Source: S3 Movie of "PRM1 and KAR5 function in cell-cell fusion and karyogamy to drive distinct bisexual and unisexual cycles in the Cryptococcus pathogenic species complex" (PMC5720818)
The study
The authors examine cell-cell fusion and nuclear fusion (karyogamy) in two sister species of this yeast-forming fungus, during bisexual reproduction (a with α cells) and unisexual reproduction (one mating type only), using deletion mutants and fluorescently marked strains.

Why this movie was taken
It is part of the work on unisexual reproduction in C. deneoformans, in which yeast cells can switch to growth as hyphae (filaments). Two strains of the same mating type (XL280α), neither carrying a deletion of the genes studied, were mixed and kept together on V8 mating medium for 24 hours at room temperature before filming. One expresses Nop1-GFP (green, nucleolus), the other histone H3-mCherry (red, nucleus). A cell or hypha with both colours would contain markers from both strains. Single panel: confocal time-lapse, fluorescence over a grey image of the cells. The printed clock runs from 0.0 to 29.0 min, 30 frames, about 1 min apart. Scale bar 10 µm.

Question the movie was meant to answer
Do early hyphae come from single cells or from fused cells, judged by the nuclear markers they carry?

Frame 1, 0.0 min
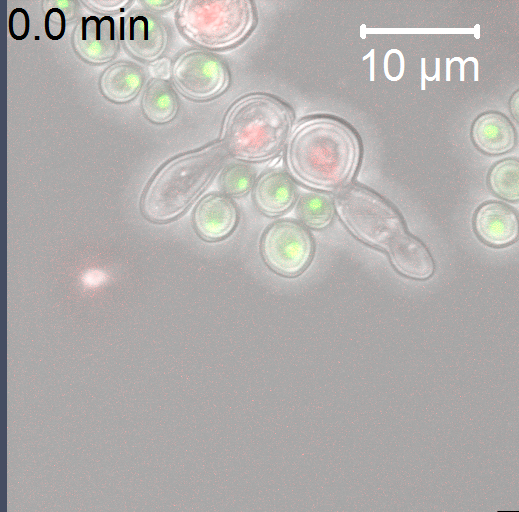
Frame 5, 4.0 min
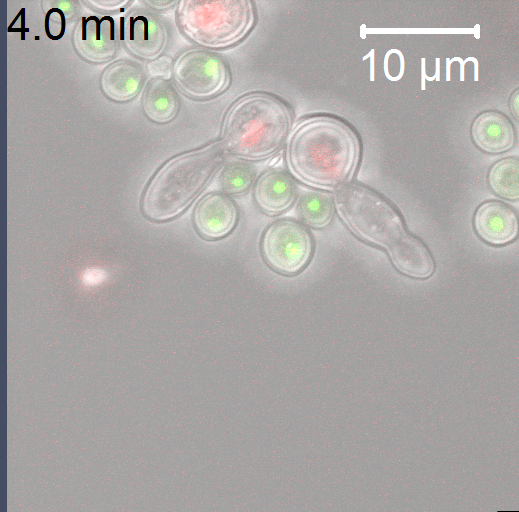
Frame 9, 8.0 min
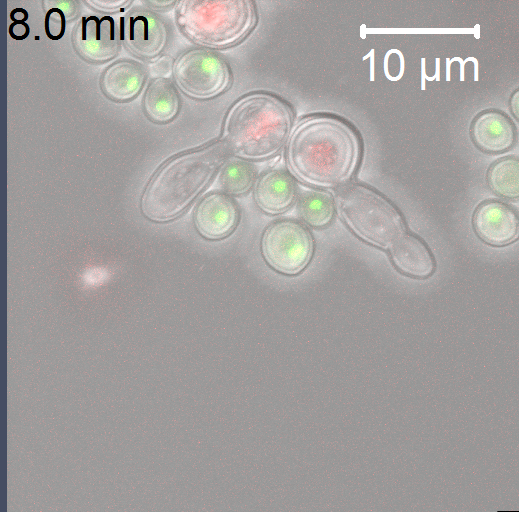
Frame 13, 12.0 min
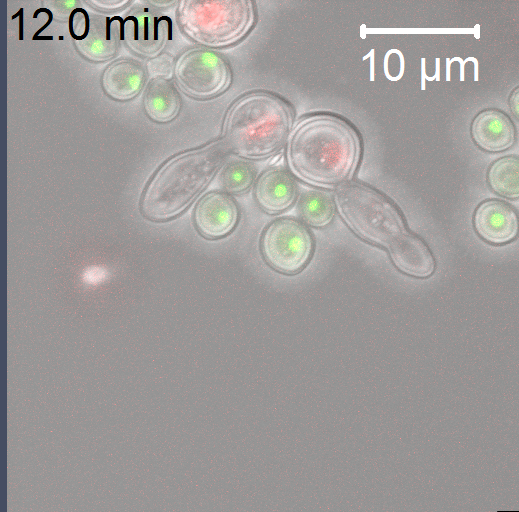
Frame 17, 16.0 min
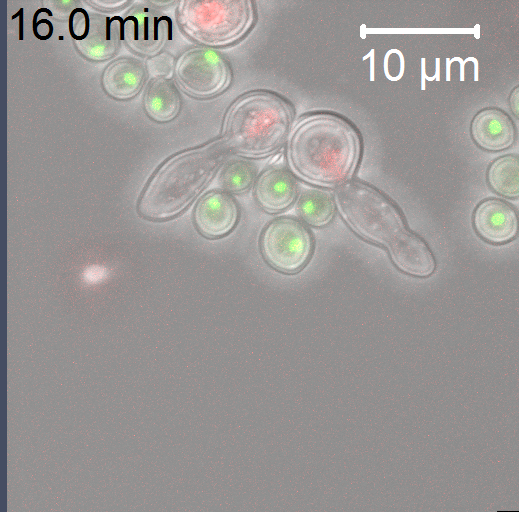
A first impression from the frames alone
Nuclei repeatedly approach the hyphal neck and withdraw without entering. Seen: the right mother's chromatin nears its neck at about 2-3, 16-18 and 23-27 min and returns toward the cell centre each time. The left mother's chromatin reaches its neck at about 18-25 min and then spreads along the adjacent wall. Neither enters, divides or separates. The two nuclei often move in opposite directions, so stage drift does not explain it. Known: in budding Cryptococcus, microtubules and dynein move the nucleus into the daughter for mitosis. Inference: positioning toward the neck may be running while a separate step, such as mitotic entry, neck anchoring or release from a retaining force, has not occurred. Passive jostling by vacuoles is an alternative, because yeast nuclei in the field also wander.

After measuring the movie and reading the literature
Nuclei wander toward the hyphal neck, then retreat
In 2 of 2 fungal cells seen with a filament in one movie, the nucleus stayed in the mother cell for half an hour, came close to the filament's opening and backed away, but no more often than confined random wandering would give.

What cannot be told comes first. With two cells, one focal plane and no microtubule, spindle-pole, septum or cell-cycle marker, the movie cannot show why these nuclei stay out of their filaments. The tests of repeated directed approach that could be run came out against it.

The observation itself holds. In 2 of 2 red-nucleus cells that have put out a filament, the nucleus stays in the round mother cell for 29 minutes. After drift removal, the right nucleus comes toward its neck at about 3, 17 and 25-27 min and withdraws each time. The left is near its neck at the start, withdraws, returns at 17-20 and 24 min, then slides along the wall. The chromatin edge comes within about 0.1 µm of the neck point once in each cell, and red never rises inside the filament. Steps are about ten times those of static debris. The reader's remark that the nuclei move oppositely is only weakly met (correlation -0.16).

Two measurements suggest orientation toward the neck. Each long axis stays within 27° of the neck direction in all frames, and one-minute steps are 2.4-2.8 times more variable along the neck axis (p about 0.007 and 0.008). Several speak against a neck-directed programme. The range along and across the neck axis is nearly equal; the right nucleus moves more sideways over eight minutes. Overall spread does not lie along the neck, and yeast nucleoli show step anisotropy of similar size. Visit counts match a confined random walk, and the right nucleus makes as many sideways visits. An elongated nucleus held in place by cell geometry would also give the bias.

The right filament hardly grew during its visits, so tip growth does not explain them; the left grew about 1 µm, overlapping its return (by eye).

I therefore favour confined wandering of a nucleus weakly oriented on the neck (50%), with passive jostling close behind (40%) and active failed insertion least likely (10%).

The paper uses this movie only to show that hyphae often come from single cells; the passages and Figs 6, 7, S8 and S11 say nothing of this motion. The nearest result is the highly mobile mother nucleus in Candida filamentation; in Cryptococcus yeast, entry into the bud at mitosis is well described. What is left as new is a description in two cells.

Deciding test: hours of z-stacks with tubulin and spindle-pole markers, whole hypha-free H3 cells as baseline, and microtubule loss.

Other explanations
(1) Passive jostling by vacuoles or crowding, orientation set by geometry: about 40%. For: yeast nucleoli wander (rms 0.10-0.50 µm against 0.76 and 0.57); visit counts fit a confined random walk; equal ranges along and across; bodies beside the nuclei move. Against: short-step bias along the neck in both cells, though an elongated nucleus slides along its long axis anyway. Vacuoles were not tracked.
(2) Active, repeated, failed insertion with a missing release or mitotic step (first reader's inference): about 10%. For: chromatin edge within 0.1 µm of the neck point once in each cell, then withdrawal without division. Against: no excess of visits, tapering does not track approach, no relevant marker.
(3) Stage drift: rejected. Focus change: not excluded with one plane; integrated red falls (R 64 to 51, L 56 to 50) with the general dimming.
(4) Septum or narrow neck blocking passage: not tested.
(5) Imaging damage: not tested; the left tip still grows.

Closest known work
Passages only were read of each.
Nearest in kind: PMC4767323, Candida albicans germ tubes at 1 frame/min: nucleus in dividing mother cells described as highly mobile, post-mitotic nuclei delayed at the presumptive septum. Same: mobile mother nucleus during filamentation. Differs: another phylum, nucleolar marker.
Nearest in organism: PMC6392335, Cryptococcus neoformans yeast: nucleus moves to the bud at mitosis under microtubules, Bim1 and dynein; unsegregated or neck-located nuclei when perturbed; neck-to-nucleus distance modelled. Differs: yeast buds.
PMC11142667: wild-type nucleus enters the bud and divides, about 6-7 min from neck to segregation. Here nuclei near the neck and retreat.
PMC6034078: Sad1 and premitotic migration.
PMC5626484: Ogataea, pre-anaphase nucleus unbiased and loosely oriented.
PMC8015250: fission yeast nucleus moves to growing tips without microtubules.
PMC8670703: unisexual ploidy; no nuclear motion in passages read.
PMC1618106 could not be opened.
Left as new: only the description, in 2 cells, of reversible approaches to the neck in a filamenting Cryptococcus mother cell.

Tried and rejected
Common drift: rejected. Tapered tip pulled to the neck: plausible by eye, but shape skew does not track the gap (r 0.10 and 0.05). The farthest point faced the neck in 80% and 70% of frames, but with an aligned long axis the baseline is about half and frames are not independent, so not used. Regular or excess visits: not above an AR(1) walk. Net spread along the neck: not found. Third red cell as hypha-free control: nearly still (step SD 0.02-0.035 µm) but cut by the frame edge and coarse, so not a valid control. GFP nucleoli: different marker, smaller cells, loose comparison only. Tip tracking by darkest pixel failed for the left tip, replaced by kymograph. S1 and S2 movies: not time-lapse.

